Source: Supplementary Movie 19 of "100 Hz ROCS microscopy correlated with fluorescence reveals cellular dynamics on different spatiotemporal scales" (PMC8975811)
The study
The authors combine a fast label-free laser-scattering method (ROCS) with fluorescence and test it on several living cell systems, including mast cells, immune cells that store mediators in secretory granules.

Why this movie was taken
It belongs to the mast cell degranulation experiments. Primary mouse peritoneal mast cells were coated with anti-DNP IgE and stimulated with DNP-HSA shortly before recording (10 s or 1 min before; the paper gives both). A small area is shown in two channels. Left, grey: TIR-ROCS, acquired at 100 Hz; brighter means stronger light scattering near the coverslip, and vesicles scatter strongly. Right, black to red to yellow: TIR fluorescence of Avidin-FITC, acquired at 5 Hz; avidin in the buffer binds the proteoglycan matrix of exocytosed granules. The printed clock runs from 0.00 to 2.48 s over 125 frames, about 0.02 s per frame; its offset from stimulation is not stated. Scale bar 1 µm.

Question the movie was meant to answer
How do granules near the coverslip behave over a few seconds in a stimulated mast cell, and what does each channel show of this?

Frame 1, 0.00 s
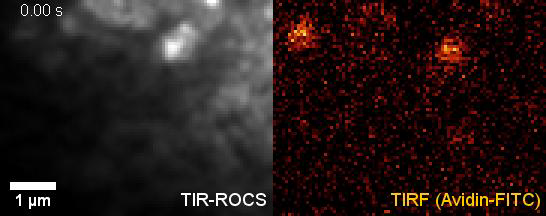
A mast cell stores histamine, proteases and other mediators in granules, packed on a matrix of serglycin proteoglycan. This cell carries anti-DNP IgE on its FcεRI receptors. In mast cells generally, multivalent DNP-HSA crosslinks these receptors, and Syk signalling and calcium entry then drive SNARE-mediated fusion of granules with the plasma membrane or with each other. Once a fusion pore opens, soluble mediators escape while the negatively charged matrix may linger, and cationic avidin from the buffer can bind it. Avidin-FITC therefore reports exposed matrix, whereas ROCS detects scattering structures near the coverslip whether or not they have fused, so the pair can test how granule motion relates to secretion.

Secretion has already begun here: avidin marks two compact sites, so at least some matrix is open to the outside. One coincides with a strong scatterer about half a micrometre across, with a dimmer partner beside it, probably a dense matrix remnant or fused granule still at the surface. The other has only weak scattering, perhaps because its matrix has swollen and lost optical contrast or lies farther from the coverslip. The neighbouring row of scatterers carries only faint, diffuse avidin, about a quarter as strong as the compact sites. These could be mostly unfused granules, though membrane folds also scatter and a little exposed or out-of-focus matrix cannot be excluded. A single frame cannot show when fusion occurred.

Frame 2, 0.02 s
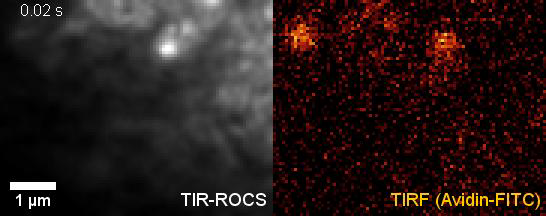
The granule material at the avidin-marked site is mobile rather than firmly docked. Its strong scatterer shifted by roughly 0.1 to 0.15 µm and now stands more clearly apart from its dimmer partner, so these are probably two separate granules or matrix remnants rather than one lobed body. If the 0.02 s step is right, that is much faster than the motion usually reported for docked granules. It would suit thermal jostling of a loosely held matrix, perhaps in a fluid-filled fusion cavity, though one step cannot separate this from a directed pull or a change in scattering.

Avidin still marks both sites at similar strength, so the matrix stays exposed, with no clear new fusion. The avidin patch near the scatterer is also slightly displaced, but photon noise limits its position, and each 5 Hz exposure can average over up to 0.2 s, so it cannot resolve this movement. The faint avidin over the neighbouring scatterers does not clearly change.

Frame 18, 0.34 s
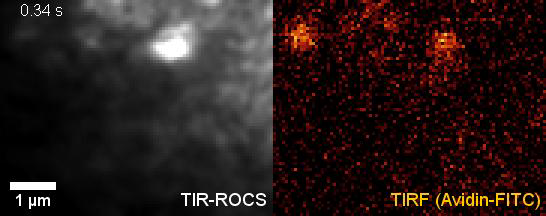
The exposed granule site keeps rearranging without leaving its place, as expected if loosely held matrix is jostling inside a fused cavity. At 0.06 s the compact scatterer falls to about half its intensity and opens into a ring that also takes in the dimmer partner, then re-forms by 0.08 s. It dims again more mildly at 0.12 s, recovers by 0.18 s, changes shape again, and ends at 0.34 s brighter and nearly 1 µm wide. These reversals within one or two steps argue against sustained transport or steady swelling, and the ring is too brief to be read as a pore opening. The last surge probably reflects matrix moving nearer the coverslip, where evanescent illumination is stronger, or interference between closely packed scatterers; growth or a new fusion cannot be inferred. The dimmer partner stays roughly in place and repeatedly reappears, supporting two bodies in contact. Neighbouring scatterers fluctuate less, consistent with firmer confinement inside the cell.

The earlier shift may therefore have been partly reshaping rather than whole-granule movement. The avidin image repeats the same noise pattern throughout, so it is apparently one held exposure and cannot test for new matrix exposure here.

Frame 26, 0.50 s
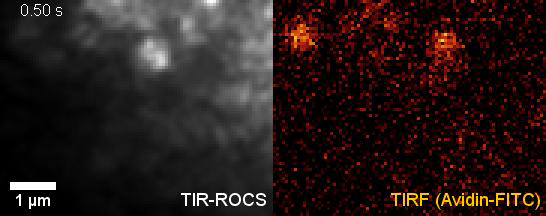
The exposed granule material now swings outward from its earlier position, so it is no longer docked or confined to one spot; whether a loose tether still holds it cannot be seen. The scatterer stays intense until 0.36 s, flattens into a bar, briefly re-forms with a side arm at 0.42 s, dims sharply at 0.44 s, then reappears as a partial ring and finally a two-lobed body. By 0.50 s it lies about 0.4 µm from its 0.34 s position, having moved roughly 0.6 µm since 0.44 s. Thermal motion of a body this size in water could nearly account for that speed; crowded cytoplasm would be expected to slow it. The dimming probably reflects matrix moving away from the coverslip or interference between its parts, not necessarily loss of material.

The dimmer partner stays behind, now clearly separated, so my earlier idea that the two remain in contact and the scatterer keeps its place was too strong. Avidin still shows the held exposure, so its offset from the scatterer does not show loss of label.

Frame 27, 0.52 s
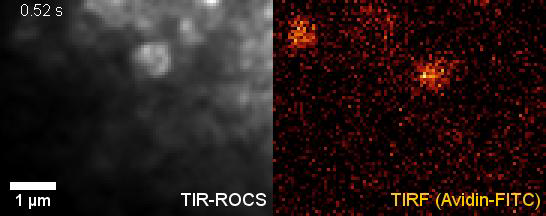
The granule matrix that avidin marks is itself what is moving: secreted material is still held together as one body but is no longer fixed at its earlier site. In the first new avidin exposure, the patch lies about 0.75 µm from its old position, on the same side to which the scatterer swung, while the other avidin site stays put. Whole-cell or stage drift therefore cannot explain the shift. The patch remains compact and about as bright, so the matrix has probably neither dispersed nor lost much label. The displacement built up since the previous exposure, not in 0.02 s.

The scatterer has meanwhile gone from two lobes to a ring-like body about 0.7 µm wide, again probably rotation, height change or interference. Its centre sits roughly 0.3 µm from the avidin patch, as averaging over the exposure could produce.

The dimmer partner stays behind without clear avidin, so it is more likely an unfused granule or membrane structure than the matrix remnant I had allowed.

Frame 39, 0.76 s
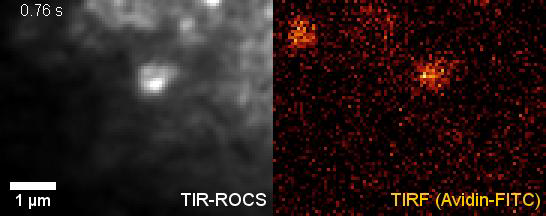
The secreted granule matrix keeps wandering as one cohesive body and now drifts further from its original site, which makes confinement in a granule-sized fusion cavity less likely. The scatterer jitters back and forth until 0.64 s, then moves about 0.45 µm by 0.76 s, further from the neighbouring scatterers, which hold their places. Brownian motion of a body this size in watery fluid can account for that step, so no motor is needed. The matrix is probably loose in the cleft between cell and coverslip, possibly still tethered, although no recoil is seen.

Its scattering passes from a ring to a compact disc at 0.60 to 0.64 s, two lobes at 0.68 s and one intense spot at 0.72 s. Such quick changes again suit tumbling or height changes rather than swelling or dissolution.

Avidin shows the same held exposure, but the scatterer now lies within about 0.15 µm of its patch, supporting their identity as one body. That exposure may therefore include moments after 0.52 s.

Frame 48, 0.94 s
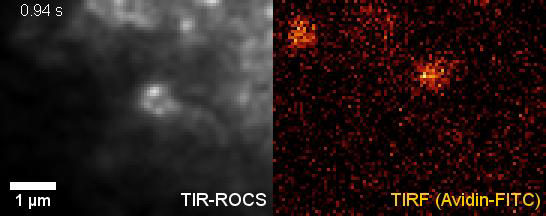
The exposed granule matrix pauses and then jumps, as expected if it makes brief, weak contacts with the membrane or glass. It stays within about 0.15 µm of one place until 0.92 s, making steps well below those expected for a body this size in open water, then shifts about 0.45 µm away from the neighbouring scatterers by 0.94 s. The quiet spell is the better evidence for a contact. The jump alone is not, because Brownian motion in watery fluid would give a step that long perhaps once in ten to fifty, and some forty have passed; a changing scattering pattern may also exaggerate the distance.

The matrix scatters as a compact, intense disc at 0.80 s, an open cup at 0.88 s and a much dimmer ring at 0.92 s, before the jump. Dimming also preceded the large move near 0.44 s, so the matrix may lift from the coverslip before moving sideways. A faint curved line beside it could be a tether, but similar faint structure appeared there earlier.

Avidin is still the held exposure, so it cannot confirm the jump or show whether label was lost.

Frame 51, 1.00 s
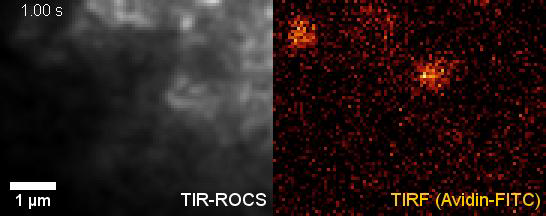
The exposed granule matrix turns and runs sideways, roughly alongside the neighbouring scatterers rather than back to them, so this move does not look like recoil toward its original site. It moves about 0.2 µm in each of the first two steps and 0.3 µm in the last, roughly 0.65 µm net in 0.06 s, mostly in one direction, while the neighbours hold their places. Brownian motion of a body this size in watery fluid would produce such a run fairly often, so no pull is needed; flow in the cleft or a lateral strand could contribute.

The matrix stays bright at 0.96 and 0.98 s, with intensity moving from one side to the other, then becomes faint and broad at 1.00 s. My suggestion that it lifts before moving sideways is therefore weakened: here the dimming comes late in the movement. It could reflect retreat from the coverslip, tumbling or interference; dispersal cannot be excluded from this frame. The held avidin exposure cannot test whether the matrix remains intact.

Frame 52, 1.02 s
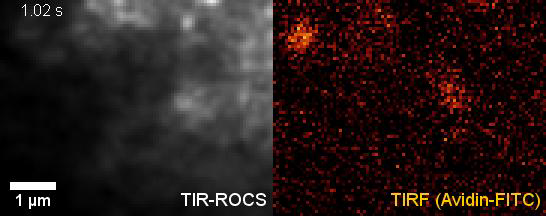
The secreted granule matrix is still present and has moved again, but the avidin on it now looks more spread out. In the new exposure the avidin patch lies about 0.6 µm from its previous position, within roughly 0.3 µm of the scatterer, which supports their being one body. The other avidin site stays nearly in place at similar strength, so drift or general bleaching is an unlikely cause.

The mobile patch is dimmer and drawn out to about 0.7 µm. Probably the matrix moved while the exposure was collected, spreading its light along the path, or spent part of that time farther from the glass. Matrix loosening or loss of proteoglycan with bound avidin would also fit.

The scatterer stays faint and broad, with only a slight brightening at its centre since 1.00 s, so dispersal and retreat from the glass both remain possible. The avidin image changes only about every 0.5 s here, so averaging may exceed the 0.2 s I assumed.

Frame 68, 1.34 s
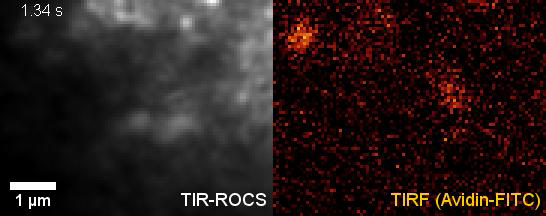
The secreted granule matrix first settles near the coverslip, then loses its single compact form, so it is either retreating from the glass or starting to come apart. From 1.08 to 1.18 s it scatters strongly as an S-shaped, then cup-like body about 0.7 µm across, staying within roughly 0.25 µm of the avidin patch. That brightness after the fade at 1.00 s shows the earlier dimming was reversible. By 1.24 s it has dimmed sharply, and by 1.34 s two faint patches lie about 0.9 µm apart, farther from the neighbouring scatterers, which hold their places.

Tumbling or height changes could split the scattering of one body into lobes, but this wide gap makes fragmentation or unravelling of the proteoglycan plausible. A separate small scatterer wanders beside the matrix from about 1.08 to 1.22 s, in steps of up to 0.4 µm. Such fast, changing motion suits a small free body, such as a shed fragment or vesicle, better than a fixed cell process. Another small scatterer appears at 1.32 s on the side facing the neighbours.

The avidin image is still the held exposure, so it does not by itself separate splitting from lifting at 1.34 s.

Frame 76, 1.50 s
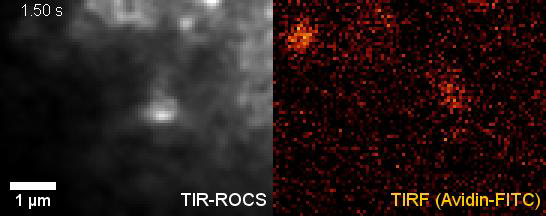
The secreted granule matrix re-forms as a compact scatterer, so the widely spaced patches at 1.34 s were probably not lasting fragments. My suggestion that it was coming apart is therefore weakened. The patches lie about 1.1 µm apart at 1.36 s, fade to a diffuse haze at 1.40 s, then give a faint ring at 1.42 s and a small spot at 1.44 s. By 1.48 s two bright lobes stand about 0.45 µm apart, and by 1.50 s one intense spot dominates. A single body that lifts, tumbles and returns to the stronger evanescent light near the glass could do this, although an elastic matrix loosening and drawing together again is possible.

A small scatterer on the side facing the neighbours persists from 1.36 to 1.44 s, and a faint streak then extends from the matrix in that direction. This could be a membrane or proteoglycan tether, but continuity is not resolved. The neighbours stay put, and the held avidin exposure cannot yet show whether labelled matrix was shed.

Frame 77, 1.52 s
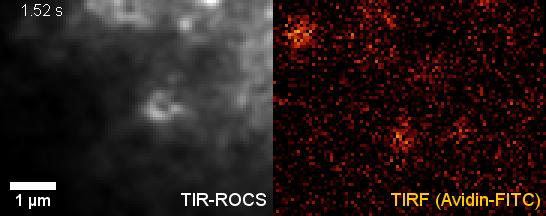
The secreted granule matrix still gives only one clear mobile avidin patch, so this exposure does not show it splitting. The patch lies about 1.4 µm from its previous place, farther from the neighbouring scatterers, and the old position is almost empty. A second, weaker spot about 1.3 µm to its side lies where faint avidin was already present in earlier exposures, so it is more likely fixed label or background than a new piece, although it is slightly stronger now. The other avidin site keeps its place, so drift does not explain the move.

The scatterer changes from one bright spot to an open ring about 0.6 µm wide, still one body, and sits about 1 µm from the clear patch. Earlier avidin images fitted best with the matrix's positions 0.1 to 0.3 s after they first appeared, so each probably collects light over the interval in which it is displayed. This patch may therefore record places the matrix has yet to reach, and the offset does not mean that label and scatterer have separated.

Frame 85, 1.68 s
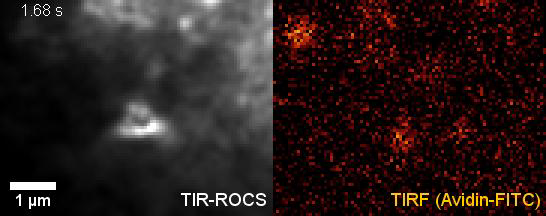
The secreted granule matrix fades almost out of view and then returns strongly about 0.5 µm further from the neighbouring scatterers, which hold their places. It breaks into faint patches at 1.54 s and is barely detectable at 1.58 s, yet by 1.60 s it has three joined lobes. These spread slightly at 1.62 s, become an arc and an intense spot by 1.66 s, then a triangular body with a bright base about 1 µm wide. Rapid recovery favours a cohesive matrix lifting, tumbling and settling near the glass over lasting dispersal, though elastic loosening and recoil could look similar.

At 1.62 s a faint chain links it toward the neighbours, and a small scatterer remains on that side at 1.66 and 1.68 s. This modestly strengthens the tether idea, but a separate vesicle or membrane fold would also fit.

The matrix has moved toward the clear avidin patch and now lies about 0.4 µm from it, as expected if the held image was collected while the matrix travelled. No strong scatterer stands at the weaker spot, which supports fixed label or background there rather than a second piece.

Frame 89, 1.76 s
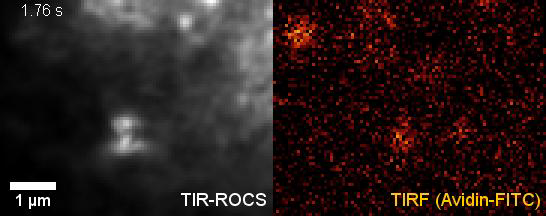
The secreted granule matrix travels on as one body, shifting about 0.4 µm further from the neighbouring scatterers, which hold their places. After a first step of about 0.25 µm it moves only 0.1 to 0.15 µm at a time, less than a body this size would usually cover in open water, so drag near the glass or weak adhesion may slow it, although four steps are few. Its scattering goes from a triangle to a ring at 1.70 s, a bright three-armed form at 1.72 s, a dim blur at 1.74 s and two lobes at 1.76 s, again suiting tumbling or height changes.

A faint side arm from its base persists through most of these changes and could be a loose proteoglycan strand. The small scatterer toward the neighbours appears closer to the matrix by 1.74 s, then nearly vanishes, so a fixed membrane fold is less likely and a continuous tether remains unproven.

The matrix now lies within about 0.1 µm of the clear avidin patch, although that image first appeared at 1.52 s, when it was about 1 µm away. This supports their identity and the idea that the image was collected over the interval in which it is held.

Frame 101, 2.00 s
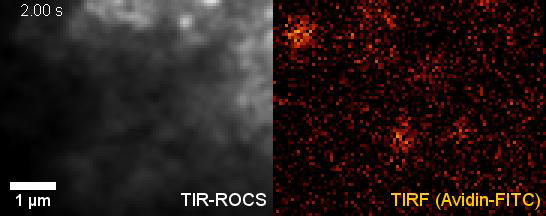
The secreted granule matrix now leaves the layer near the coverslip that TIR-ROCS can detect, probably by lifting away from the glass. It peaks as an intense compact body at 1.80 s, becomes a weaker triangular ring at 1.84 s and a dim three-armed form about 1.3 µm wide at 1.88 s, while drifting roughly 0.5 µm further from the neighbouring scatterers. By 1.92 s only haze and a small spot remain, and at 1.96 and 2.00 s it cannot be picked out, while the neighbours keep their places and brightness.

Dimming and blurring almost in place suit retreat from the evanescent light, and diffusion could carry it a few hundred nanometres in this time. Swelling or dispersal of the proteoglycan, with loss of optical contrast, would look similar. This fade goes deeper than the earlier ones but has not yet lasted as long as the faint spell from 1.24 to 1.44 s, so it could still reverse. A small scatterer is briefly visible again at 1.86 s, about 1.4 µm behind on the side of the neighbours. It has not followed the matrix outward, which weighs against a short tether between them.

Avidin's persistent patch is still the held exposure, so it does not show that matrix remains there.

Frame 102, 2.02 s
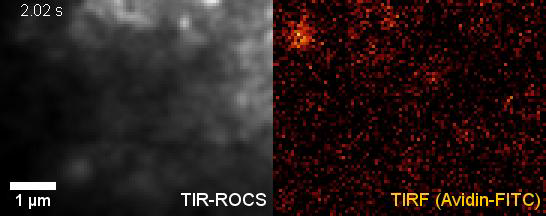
The secreted granule matrix has largely left the evanescent layer in both channels, so avidin now supports the retreat that scattering suggested by 2.00 s. In this new exposure the mobile patch is gone and no new one replaces it. The traces that remain away from the cell's neighbouring scatterers lie where faint avidin was present in earlier exposures too, so they need not be remnants of this matrix. The other avidin site keeps its place and strength, so bleaching or focus loss is unlikely.

Lifting by a few hundred nanometres would dim both signals, but dispersal of the proteoglycan or fast motion smeared over the exposure would also fit. Earlier avidin images matched the matrix during the time they were held, so this one probably reports the period that begins now and would miss only brief or weak returns.

A faint scatterer about 0.5 µm across now appears roughly 1.25 µm beyond the old patch, away from the neighbours, which stay put. It could be the same matrix dipping back towards the glass, but it lacks clear avidin, so its identity is open.

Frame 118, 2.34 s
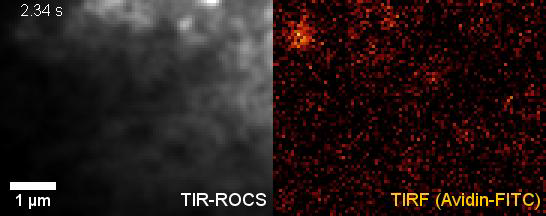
The secreted granule matrix, or a piece of it, may still be touching the edge of the evanescent layer, because faint compact scatterers come and go near where it was lost. The one seen at 2.02 s has faded by 2.06 to 2.08 s. Another appears for a moment at 2.14 s and a third at 2.32 s, both within about 0.7 µm of the last clear position and only about a tenth as bright as the matrix at its peak; at 2.34 s nothing stands out. A matrix hovering just above the detectable layer and dipping toward the glass would do this, but separate small vesicles or fragments passing through would look the same.

Nothing resembling the earlier intense forms returns, over 0.3 s after it was lost, whereas the longest earlier faint spell lasted about 0.2 s. A lasting departure into deeper fluid is therefore more likely than another tumble, and diffusion could carry it that far. A long, slack tether or a swollen matrix with little contrast remains possible.

The dimmer partner stays within about 0.1 µm of its place while its shape flickers, which fits a granule or membrane structure held by the cell. Avidin is still the held image; if it is being collected over this time, labelled matrix has not returned for long.

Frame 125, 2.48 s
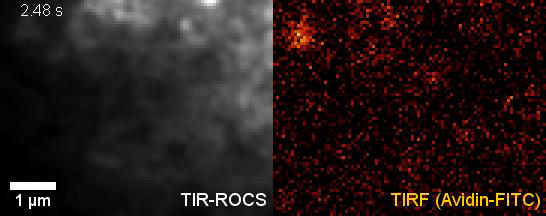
The secreted granule matrix does not return in strength to the evanescent layer by the end of the recording, about 0.5 s after it was lost from view, which favours release or drift into deeper fluid over another brief tumble. A faint patch at 2.38 s, in the same area as the faint scatterers at 2.02, 2.14 and 2.32 s, and a thin streak at 2.48 s are far dimmer than the matrix was and do not persist. They could be the matrix still dipping toward the glass, or other small bodies; they cannot be identified. Swelling or dispersal of the proteoglycan also remains possible.

The neighbouring scatterers, including the dimmer partner, hold their places and only flicker in brightness, as expected for granules or membrane structures confined by the cell. The partner has no clear avidin, whereas the row of neighbours keeps the same faint, diffuse avidin, so whether any of these have fused is open. Avidin thus identified which material was most clearly exposed and, in the last image, its near-disappearance from the layer, while ROCS supplied the fast movements between exposures. Neither channel clearly caught a fusion event, so the matrix was followed after secretion, not during it.

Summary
Mast cells store mediators on a serglycin proteoglycan matrix. In mast cells generally, antigen crosslinks IgE-bound FcεRI, and calcium entry and SNARE proteins drive granule fusion, which exposes matrix that avidin can bind. Here two compact sites are already avidin-positive at 0.00 s, so secretion preceded the recording. The matrix at one site scatters strongly. It jostles locally until about 0.34 s, then leaves its dimmer partner, and the 0.52 s avidin image confirms that labelled material moved. A pause, a jump and a sideways run follow, with repeated fading and recovery that probably reflects tumbling or height changes. By 1.76 s it lies about 2.2 µm from its start. Its motion over short times corresponds to roughly 0.4 to 0.5 µm²/s, about half the calculated value for a 0.6 µm sphere in open water, as drag near glass or membrane would give. It fades by about 1.96 s, and the last avidin image lacks its patch. It probably lifted into deeper fluid, although dispersal is possible; faint scatterers flicker nearby at 2.02, 2.14, 2.32 and 2.38 s. The other avidin site and the neighbouring scatterers stay put throughout.

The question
The movie answers partly. Near the coverslip, one exposed granule matrix wanders quickly, mainly parallel to the glass, and leaves within about two seconds, while most neighbouring scatterers, probably unfused granules or membrane structures with only faint avidin, flicker in place. Avidin shows which material is clearly exposed, that it moves (images at 0.52, 1.02 and 1.52 s), and that it nearly disappears (image at 2.02 s). ROCS shows the motion between exposures, notably at 0.44–0.50, 0.92–1.00 and 1.52–1.76 s, but cannot tell exposed from unfused material. The displayed avidin changes only every 0.5 s of the printed clock, and the images at 0.52, 1.02 and 1.52 s match scatterer positions about 0.1 to 0.3 s later, so offsets between the channels do not mean separation. A weak second avidin spot at 1.52 s is present in other exposures too and is no evidence of splitting. No fusion event is clearly caught, and one mobile matrix cannot represent all granules.

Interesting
The matrix seems to leave as one cohesive body rather than dissolving in place. In other work, activated mast cells release stable, membraneless granule remnants that bind avidin and keep proteases and TNF on heparin and polyamines (PMC13010460), so this body could carry mediators away. I am moderately sure that it moves as a unit, less sure of its release. Fast three-dimensional imaging of labelled serglycin or bound protease could follow its fate.

The matrix holds still at 0.76–0.92 s and then moves about 1 µm along a bent path by 1.00 s. Brief adhesion followed by Brownian motion is enough; a proteoglycan or membrane tether is possible but weakly supported, since the small scatterer between matrix and neighbours did not follow it outward. Many tracks, a membrane dye, heparinase and changed buffer viscosity could separate these explanations.

The other avidin site stays fixed and bright with only weak scattering. Its matrix may be swollen, or retained in a fusion pocket; I am confident of the contrast, not the cause. Membrane dye with a fluid-phase tracer could reveal a pocket, and repeating this across many sites would show whether retained and mobile matrices are distinct outcomes.

